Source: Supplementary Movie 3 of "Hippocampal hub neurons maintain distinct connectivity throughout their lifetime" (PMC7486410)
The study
The authors label the GABA neurons born earliest in the embryo with GFP (Dlx1/2-CreER mice with a GFP reporter, tamoxifen at E7.5 or E8.5) and study their anatomy, electrical properties, connections and activity in hippocampal area CA1 of young and adult mice.

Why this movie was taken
It is cited as an example of two-photon calcium imaging in awake adult mice. A virus expresses the red calcium sensor jRGECO1a (brighter when calcium rises) in dorsal CA1, viewed through a chronic glass window. The mouse is head-fixed in the dark on a non-motorized treadmill and can run or rest freely. Fields were 400 × 400 µm, acquired at 9.85 Hz. The movie is one grayscale panel, presumably the jRGECO1a channel, without labels, clock or scale bar. Unsure: the CA1 layer (stratum oriens or pyramidale), the playback speed, and whether a GFP-labelled neuron is in view.

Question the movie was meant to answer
Which cells in the field change their calcium signal during spontaneous behaviour, when, and separately or together?

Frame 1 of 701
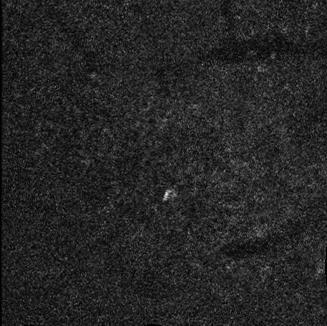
This is dorsal CA1 of an awake mouse, where pyramidal cells, the excitatory output neurons, work under the control of a sparse, diverse set of GABA interneurons. When a neuron fires, voltage-gated channels let calcium into its soma and dendrites; jRGECO1a binds it and brightens, then fades over a few hundred milliseconds or longer as calcium is cleared, so each transient is a slow, smoothed report of spikes. In other CA1 recordings, pyramidal cells fire sparsely, while many interneurons follow running or rest and can be recruited together. The experiment asks which cells here become active as the mouse runs or rests, and whether they do so alone or in groups.

At this moment most of the population appears quiet: nearly all the tissue sits at a low, grainy baseline, and only a few faint soma-sized patches emerge from it. One compact object near the middle of the field, roughly 15 µm across and so about the size of a cell body, is clearly brighter. It may be firing, or may simply hold more sensor or resting calcium; one frame cannot decide. The elongated dark bands are probably blood vessels, which contain no sensor and absorb light. The animal's behaviour is not shown.

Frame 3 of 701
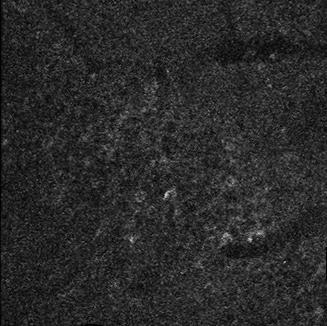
Calcium rises across much of the pyramidal layer, the packed band of output-cell somata that crosses this field obliquely, and a scattered group stands out from it. On the far side of the central cell the layer gains about a fifth. The brightest somata are two or three beside the lower vessel, another below and to one side of the central cell, and faint rings flanking that cell. The rings are cell bodies, with sensor filling the cytoplasm around a dark nucleus. The tissue on one flank of the layer, probably dendrites and axons, brightens too, while that near the upper vessel hardly changes.

If every acquired frame was kept, only about 0.2 s has passed, fast enough for spike-driven calcium entry to brighten jRGECO1a but too short to show its decay. A shared volley of excitatory input could recruit so many cells at once. A depth shift is a weaker explanation, because the layer and vessels keep the pattern they have at the same depth in the authors' stack of this field (Supplementary Movie 2).

The central cell stays about as bright as before, so it does not visibly join and may be firing already or simply rich in sensor.

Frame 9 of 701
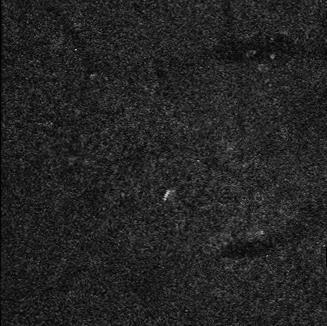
The first response fades and a second, different one follows, so CA1 produces two brief population events within about 0.6 s. Layer brightness falls back part-way within 0.2 s of the first, rises again by about a fifth 0.2 s later as other somata light up on the far side of the central cell, and is near baseline by this frame. Many of the single somata flash for only one or two steps.

That is quick for jRGECO1a, whose signal took about 0.39 s to fall by half in mouse visual cortex (PMC4846379). Some frames may have been dropped, which would make real transients look clipped. Not everything is so abrupt: the cells along the lower vessel dim step by step over about 0.6 s, and so does the tissue on the layer's far flank, as expected when pumps and exchangers clear calcium.

The tissue stays at the same depth throughout, so I favour shared firing over movement, although small shifts cannot be excluded. The central cell stays bright with only small fluctuations, so it is probably sensor-rich or tonically active.

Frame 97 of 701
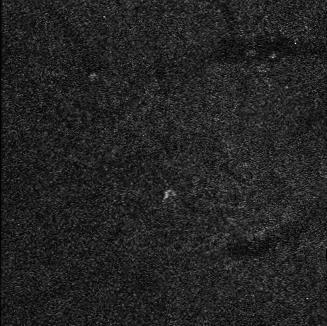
Over about 9 s, if no frames were dropped, CA1 is mostly quiet but is interrupted by brief, partly shared responses. About 0.6 s in, cells along the lower vessel brighten together and fade over roughly 0.6 s, as calcium clearance would predict. Within the next 0.4 s the pyramidal layer gains about 16%, with several separate somata on the far side, and about 1.2 s later it gains about 20% again. Each layer-wide event is largely over 0.2 s afterwards. The depth of the tissue does not change with them, so movement into focus is an unlikely cause; synchronous input to many output cells fits better.

One cell also appears alone: about midway, a soma-sized arc between the two vessels lights up for a single 0.2 s step. A brief burst in a sparsely firing pyramidal cell or an interneuron would both fit, but one step cannot show its decay. Late in the interval a weaker layer-wide flicker passes.

The central cell takes no clear part. It looks like a partial ring, probably cytoplasm around a dark nucleus, and its signal fits high sensor content or tonic activity.

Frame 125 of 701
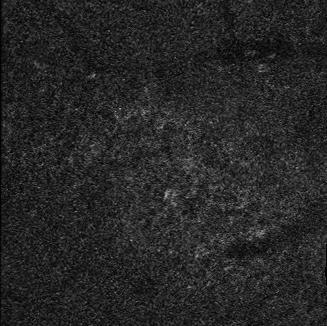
After more than 2 s of near silence, the pyramidal layer of CA1 brightens within about 0.2 s by more than a quarter, a widespread response rather than a single-cell one. The glow follows the band of packed somata from the far side of the central cell toward the lower vessel, and stops at its edges: the tissue beside the upper vessel hardly changes. It therefore probably comes mainly from many faintly active output cells and their processes within the layer, several of which show as soma-sized patches.

A shared volley of excitatory input could raise calcium in so many cells together. In other recordings large numbers of CA1 pyramidal cells are sharply activated during sharp-wave ripples, and about a third of synchronous calcium events coincide with one (PMC9640218), but no electrical signal is shown here.

A depth shift is a poor explanation, because the arrangement of somata and vessels stays that of the same tissue depth. The central cell brightens only slightly.

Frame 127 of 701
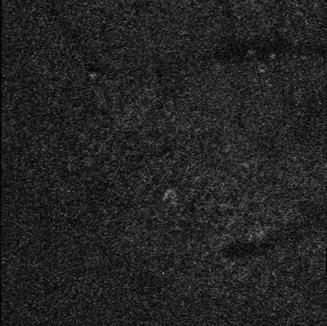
The layer-wide response is almost gone about 0.2 s later, if no frames were dropped: only about a tenth of the added signal remains. The faint somata on the far side of the central cell, and the patch below it toward the lower vessel, have nearly merged with the baseline.

This is faster than jRGECO1a's usual half-decay of about 0.4 s, which would normally point to tissue leaving the focal plane. Yet the plane does not measurably change: the same somata and vessels remain in view, and the glow had brightened the layer's own soma pattern rather than replacing it with another. A brief synchronous volley, with each cell firing few spikes, therefore remains the better reading, and the apparent speed may partly mean that the movie has been thinned in time.

The central cell falls back to its earlier level as a clearer ring, and the patch on the lower vessel's upper side dims but persists. These two may have joined weakly.

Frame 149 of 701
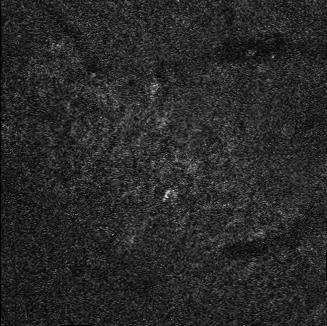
CA1 produces a run of partly shared responses that ends in the largest so far. About 0.2 s in, the central cell and a cluster between it and the lower vessel brighten for one step. About 1.2 s in, the whole pyramidal layer gains about 19%, and ring-shaped somata stand out at the end of the lower vessel. A lone soma just below the central cell follows about 0.6 s later. Each flash is largely over within 0.2 to 0.4 s, if no frames were dropped.

Over the last 0.4 s the response builds. First several far-side somata light up, three of them strongly, with the layer moderately brighter; then the layer reaches almost 40% above baseline while some of those first cells are already dimming. Such spread across cells over a few hundred milliseconds fits a volley that recruits cells in sequence.

The depth of the tissue is steady and the spots near the upper vessel do not change consistently, so movement is unlikely to be the main cause. The central cell stays crisp and brightens modestly, so it may join in.

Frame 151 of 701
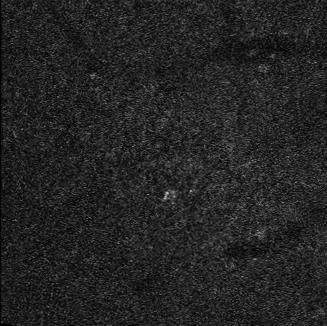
The layer-wide response is nearly over within about 0.2 s, if no frames were dropped, with about a tenth of its rise left. One of the far-side somata that lit up just before the peak is still partly bright and is fading over roughly 0.4 s, as expected when calcium is cleared after firing. Other somata have sunk almost to baseline, which is quick for jRGECO1a and may mean that each fired only briefly or that the movie has been thinned in time.

Movement does not explain the loss well. The somata and vessels remain those of the same tissue depth, and the soma-sized ring below the upper vessel is equally bright before and after, so no cells come into view in exchange for those that fade.

The central cell dims with the rest, which leaves a weak, shared response possible. The patch on the lower vessel's upper side persists, probably a sensor-rich or tonically active cell.

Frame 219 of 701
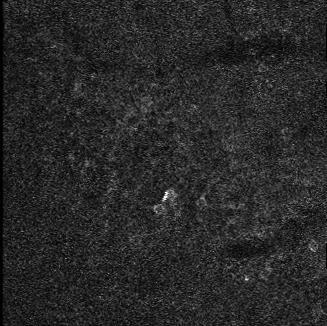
The central neuron fires its first clear transient here, and CA1 also produces two scattered group responses over about 7 s. About 1 s in, a soma beside the central cell and patches along the lower vessel light up with a modest rise across the layer, then fade. About 0.8 s later the central cell nearly doubles within 0.2 s and decays over about 0.6 s. The tissue depth is unchanged during this, so spike-driven calcium entry and clearance explain it better than refocusing. Most of its neighbours stay dim.

Soon afterwards blank margins appear at the edge of the corrected image, so the tissue is displaced and probably moving. The mouse may have begun to move, but its behaviour is not shown.

At the end another group lights up: a ring-shaped soma touching the central cell, one on its other side and more around the lower vessel, with a faint glow along the far side. The plane is slightly deeper than before and the image displaced, so focus may contribute. At a similar depth about 1 s earlier, however, these cells were dark, which favours shared firing.

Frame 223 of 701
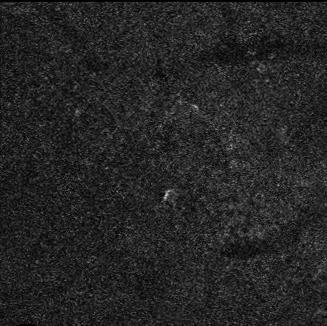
The scattered group goes dark within about 0.2 s, if no frames were dropped, while the tissue is moving. The ring touching the central cell, the one on its other side and those around the lower vessel all fall to near baseline together, which is fast for jRGECO1a. The central cell's comb-like edge just before the loss, with successive scan lines displaced, points to movement, probably a twitch or step by the mouse, and the plane shifts during these frames.

The shift makes the fade hard to interpret, but it does not easily explain why the cells were bright. By this frame the plane lies at least as deep as when they were lit, and they stay dark, as they did at a similar depth about 1 s before. A brief shared burst, with its decay partly hidden by movement, is therefore more likely than a neighbouring layer passing through focus.

A compact cell between the central cell and the upper vessel seems slightly brighter at the end. The central cell dims by about a quarter over 0.4 s, possibly calcium clearance or a change of slice.

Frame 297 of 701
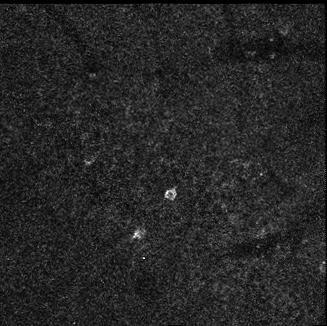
The central neuron fires a strong transient, and later the soma below it lights up, over about 7.5 s if no frames were dropped. About 2.2 s in, the central cell's signal begins to rise; it roughly doubles within 0.6 s, fills its dark centre and then declines by half over the next 0.6 s. The plane is slightly shallower as the signal climbs but back at its usual depth for the peak and the whole decay, so spike-driven calcium entry followed by clearance is the secure reading. Process-like structures at the field's edge are bright at the same time; they could be active dendrites or a local shift.

About 1.4 s after that peak, a group of ring-shaped somata on the far side flashes with a brief rise of the pyramidal layer, mostly gone 0.2 s later, at a steady depth. The central cell brightens only a little with it.

At the end, the soma below and to one side of the central cell doubles in brightness within 0.2 s. The tissue is just beginning to shift toward a shallower plane, so better focus may contribute; a gradual fade would strengthen the case for firing. The central cell is again a full ring.

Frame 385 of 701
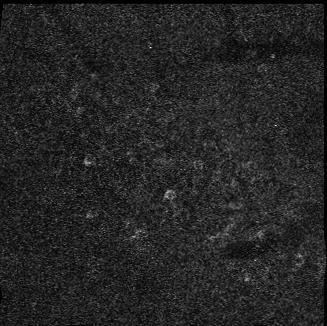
The central neuron and the soma below it are active over the same period, while the tissue lies at a shallower plane than usual. For about 2 s, if no frames were dropped, that shift brings other somata and the spots in the upper vessel into better view and probably makes the lower soma easier to see. Depth is not the whole cause: the lower soma was dark at similar depths earlier, and while the plane stays shifted it waxes and wanes nearly twofold, as repeated spiking would do. About 1.2 s in, the central cell brightens by half within 0.2 s, just after the lower soma's highest peak. A cell on the lower vessel's upper side rises more slowly. Shared input is possible.

As the plane returns, by about 2.5 s, the lower soma fades over several steps, so clearance and refocusing are mixed. The central cell declines, shows a second small rise near 5 s and then fades over 3 s, perhaps as its firing slows.

The lower soma brightens alone for one step near 8 s, again during a small shallow shift. At the end the central cell is a faint ring among scattered weak somata, with a streak beside the lower vessel that may be a process.

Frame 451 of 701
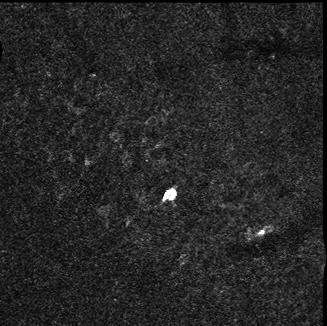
The central neuron fires another strong burst, its brightest yet, and a second cell on the lower vessel's upper side joins it. For about 6 s, if no frames were dropped, the central cell stays a mostly dim ring that is sometimes incomplete, while scattered somata around it come and go, as expected from the small depth shifts in this period. Within the last 0.4 s its signal doubles, filling the dark centre and revealing short tapered extensions, probably the bases of dendrites. The complete ring just before shows that the soma was already in focus, so movement cannot easily explain this rise; spike-driven calcium entry can.

The cell by the vessel, faint until now, gains a bright core over the same 0.4 s. Shared excitation or a change in behavioural state may recruit both cells. The pyramidal layer brightens slightly as well, but most neighbours stay dim, so the strong response is selective. The faint rings on the far side could be weakly active cells or refocusing.

Both cells can clearly respond strongly, so high sensor content alone does not explain their brightness. Their type remains unknown.

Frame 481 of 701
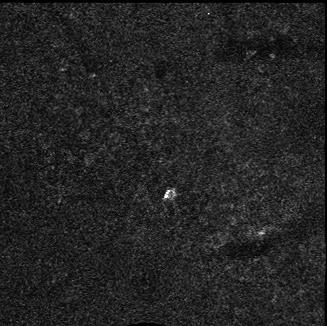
The central neuron's burst now ends in a slow decay, the clearest sign so far that it really fired. If no frames were dropped, its soma stays saturated for at least 0.5 s. By 1 s the dark centre, probably the nucleus, has reappeared. The soma then remains a bright ring for about another second before dimming toward its earlier level by 3 s. Because the ring is visible as it dims, the cell has stayed near focus, so falling calcium explains the loss better than a depth shift. Pumps and exchangers are probably clearing calcium as firing stops, although the slow tail suggests continued spiking as well.

The cell on the lower vessel's upper side has already dimmed at 0.5 s, while the central cell is still saturated, so the pair was active together but probably not for equally long. Both look slightly brighter around 2 s, perhaps from renewed firing, but small image shifts could produce this. Neighbouring somata only flicker and then fade, so the strong response remains selective.

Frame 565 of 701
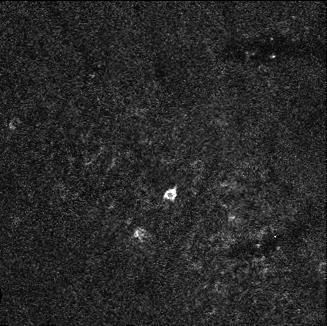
The central neuron fires in repeated bouts, and its partner changes. If no frames were dropped, the cell on the lower vessel's upper side brightens sharply 1.4 s in while the central ring barely changes, then dims by 2.8 s. So these two cells can be active independently, and their earlier joint burst need not mean a fixed coupling.

The central cell dims by 4.3 s, brightens again at 5.7 s and dims at 7.1 s. Its ring stays visible throughout, which favours calcium rising and falling with spiking, although the scattered rings at 7.1 s suggest a depth shift too.

Within the last 1.4 s it becomes strongly bright, with short extensions, probably dendrite bases, showing again. The soma below it lights up at the same time, as it did earlier, and so does a ring near the field's edge. This repeated pairing makes shared input more plausible, but one tissue depth could bring the lower soma into view each time. The vessel cell does not clearly join in, though the changed spots around it leave its focus uncertain.

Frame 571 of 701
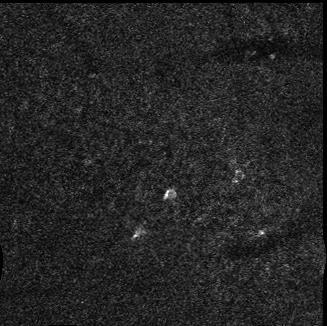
The central neuron and the soma below it stay active together for about half a second, if no frames were dropped, while the tissue lies at a shallower plane and then returns. For the first 0.4 s the plane stays shifted and the lower soma becomes brighter at that constant depth, so firing rather than focus raises it. The central ring is already declining from its peak, so the two cells overlap without rising in step. Shared input gains some support, though two cells active together cannot prove it.

By 0.6 s both are dimmer, the lower soma most sharply. The plane returns toward its usual depth in the same step, and the central cell changes from an even ring with extensions to a smooth body lit along one side, so another slice through each soma probably explains part of the loss and clearance the rest.

A ring-shaped cell between the two vessels appears 0.2 s before the end, while the plane is still shifted, and remains bright after the plane returns. That persistence makes firing more likely than refocusing. A spot on the lower vessel's upper side brightens only slightly.

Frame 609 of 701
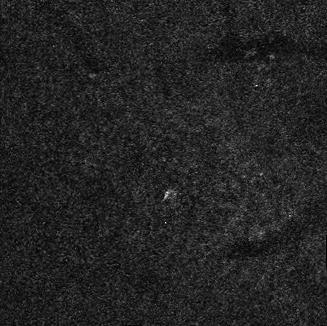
The soma below the central neuron and the ring-shaped cell between the vessels fade together over about 1.3 s, if no frames were dropped, as expected when spiking slows and calcium is cleared. Both are dimmer at 0.6 s, weaker still at 1.3 s and lost by about 2 s. The plane stays near its usual depth through this decline, so falling calcium is a better explanation than loss of focus, and it supports firing in both cells.

The central neuron does not follow them. It keeps a steady, raised signal for more than 3 s, appearing as a fuller ring around 2 s, so it probably keeps spiking after its neighbours stop: their activity overlaps but is not locked together.

About 0.8 s before the end the tissue jumps briefly to a shallower plane, showing other somata and a bright spot in the upper vessel, and the image then settles back to its starting alignment. The central cell dims to a partial ring over these last steps, so clearance and a change of slice cannot be separated. The patch above the lower vessel stays faintly visible.

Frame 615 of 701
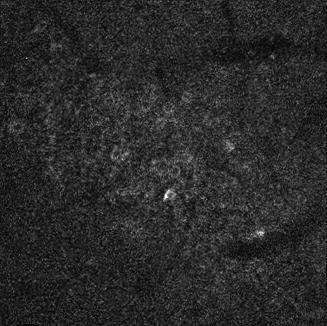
A broad stretch of the pyramidal layer brightens within about 0.2 s, if no frames were dropped, in one of the largest population responses of the movie. The neighbours are still dim one step earlier. Then the layer gains more than a third from the central cell across the far side, and about half of its somata rise clearly above their own baseline, some as bright complete rings and one as a compact spot between the vessels.

The bright rings sit on the layer's own soma pattern, and the tissue is at its usual depth with the image steady. The soma and spots near the upper vessel do not dim as these cells appear. Synchronous calcium entry in many output cells, driven by a shared volley, is therefore more likely than a neighbouring layer moving into focus. Such synchrony is known from sharp-wave ripples in other CA1 recordings (PMC9640218), but no electrical record or behaviour is shown here.

The central cell brightens modestly and the cell on the lower vessel's upper side regains a bright core, so both probably join. A gradual decay would strengthen this reading.

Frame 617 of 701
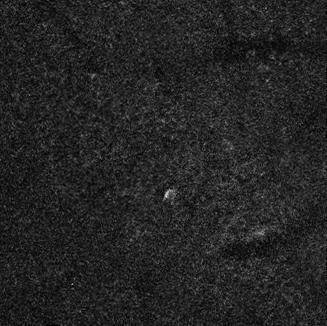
The population response is nearly over about 0.2 s later, if no frames were dropped. The ring-shaped cells on the far side of the central neuron sink close to baseline, although the layer's overall signal is still slightly raised and settles a further step later. This is faster than jRGECO1a's published half-decay of about 0.39 s (PMC4846379), so either the cells fired only briefly or the movie has been thinned in time.

Movement is still a poor explanation. The same somata and vessels are in view at the same depth before, during and after the event, and the image needs no correction here. I therefore keep the reading of a brief, shared volley in output cells, while accepting that its true duration is uncertain.

The cell on the lower vessel's upper side and the central neuron lose their added signal more gradually, over about 0.4 to 0.6 s, as calcium clearance would predict. The central neuron keeps its one-sided partial ring and is close to its earlier level.

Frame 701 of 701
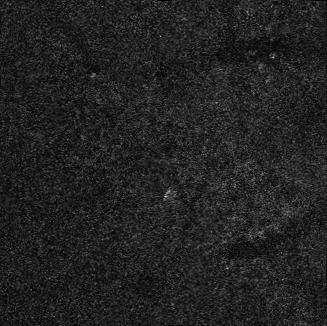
The cell on the lower vessel's upper side fires strongly while the central neuron stays quiet, and CA1 then produces one more group response. If no frames were dropped, a cluster of somata around the lower vessel flashes near 1.8 s, and the vessel cell flares at 2 s and again at 2.6 s, when its core saturates; it then falls unevenly over about 1.5 s. The tissue depth is steady, so repeated spiking with calcium clearance explains this better than refocusing. The central neuron stays at its lowest level, so the two cells can be active separately.

Near 5 s a ring touching the central cell, another on its other side and more around the lower vessel light up with a streak along the far side, and the layer stays raised for about 0.4 s. These are the same cells that flashed together near 22 s, now at the usual depth. Recurrence of one group at two different depths favours a cell assembly recruited by shared input over chance refocusing. The central cell rises modestly with it.

Afterwards CA1 is quiet and the central cell a dim partial ring. Cell types and any link to running remain unresolved.

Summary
CA1 pyramidal cells and interneurons admit calcium when they spike. jRGECO1a reports this by brightening, then dims over hundreds of milliseconds. Times assume no dropped frames; many flashes fall faster than the published half-decay of 0.39 s (PMC4846379), so the movie may be thinned in time and real durations longer.

The field crosses the pyramidal layer obliquely. Most cells are near baseline most of the time, but the whole layer brightens briefly near 0.3 and 0.7 s, then at about 2, 3, 12.6, 14, 15, 16, 27, 62 and 68 s. In the largest, at 15 and 62 s, the layer gains more than a third. The depth of the tissue does not change with these events.

The central neuron fires clear transients at about 17, 25, 31, 46 and 57 s. The cell on the lower vessel's upper side joins at 46 s and fires without it near 50 and 65 s. The soma below the central neuron is active near 30–32 and 57–58 s. From about 18 to 61 s the image is repeatedly displaced, so the tissue was moving for much of this time.

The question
The movie shows both separate and shared activity. The most secure single-cell transients are the central neuron's at frames 169, 251 and 451–481, with further bouts at 309 and 565, and the vessel cell's at 451, 493–495 and 637–651. The soma below overlaps with the central neuron at frames 297–319 and 565–571. Both coincide with a shallower plane, but this soma stays dark in other equally shallow frames, so focus alone does not explain it.

Shared events at frames 3, 7, 19, 31, 125, 139, 149, 161, 265, 615 and 667 involve many somata in the same plane, probably synchronous volleys in output cells. The clearest ones all fall when the image is at its resting alignment and none while it is displaced. That would fit immobility, but image steadiness is only an indirect sign; running, rest, cell type and GFP identity are not shown.

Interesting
The same cells recur in separate events: the group at frame 219 returns at 667, and the one at 265 reappears within the larger event at 615. These are the best pattern matches between distant frames in the movie. I am fairly confident that they are assemblies recruited together, perhaps during sharp-wave ripples, which sharply activate many CA1 pyramidal cells in other recordings (PMC9640218). Simultaneous field recording and treadmill data would test this.

The central neuron decays far more slowly than its neighbours, over 3 s after 46 s, and stays bright for over 3 s after 57 s. It may spike in prolonged trains, as many interneurons do. I am moderately sure its activity is prolonged; targeted recording, then staining for GFP and interneuron markers, would identify it.

Small compact spots recur in and beside the upper vessel. They brighten when the plane becomes shallower, as at frames 301 and 601, so they mark depth rather than firing. They could be vessel-associated cells or sensor aggregates, since jRGECO1a is known to accumulate in lysosomes (PMC4846379). Imaging sensor-free tissue and staining for perivascular cells would tell.

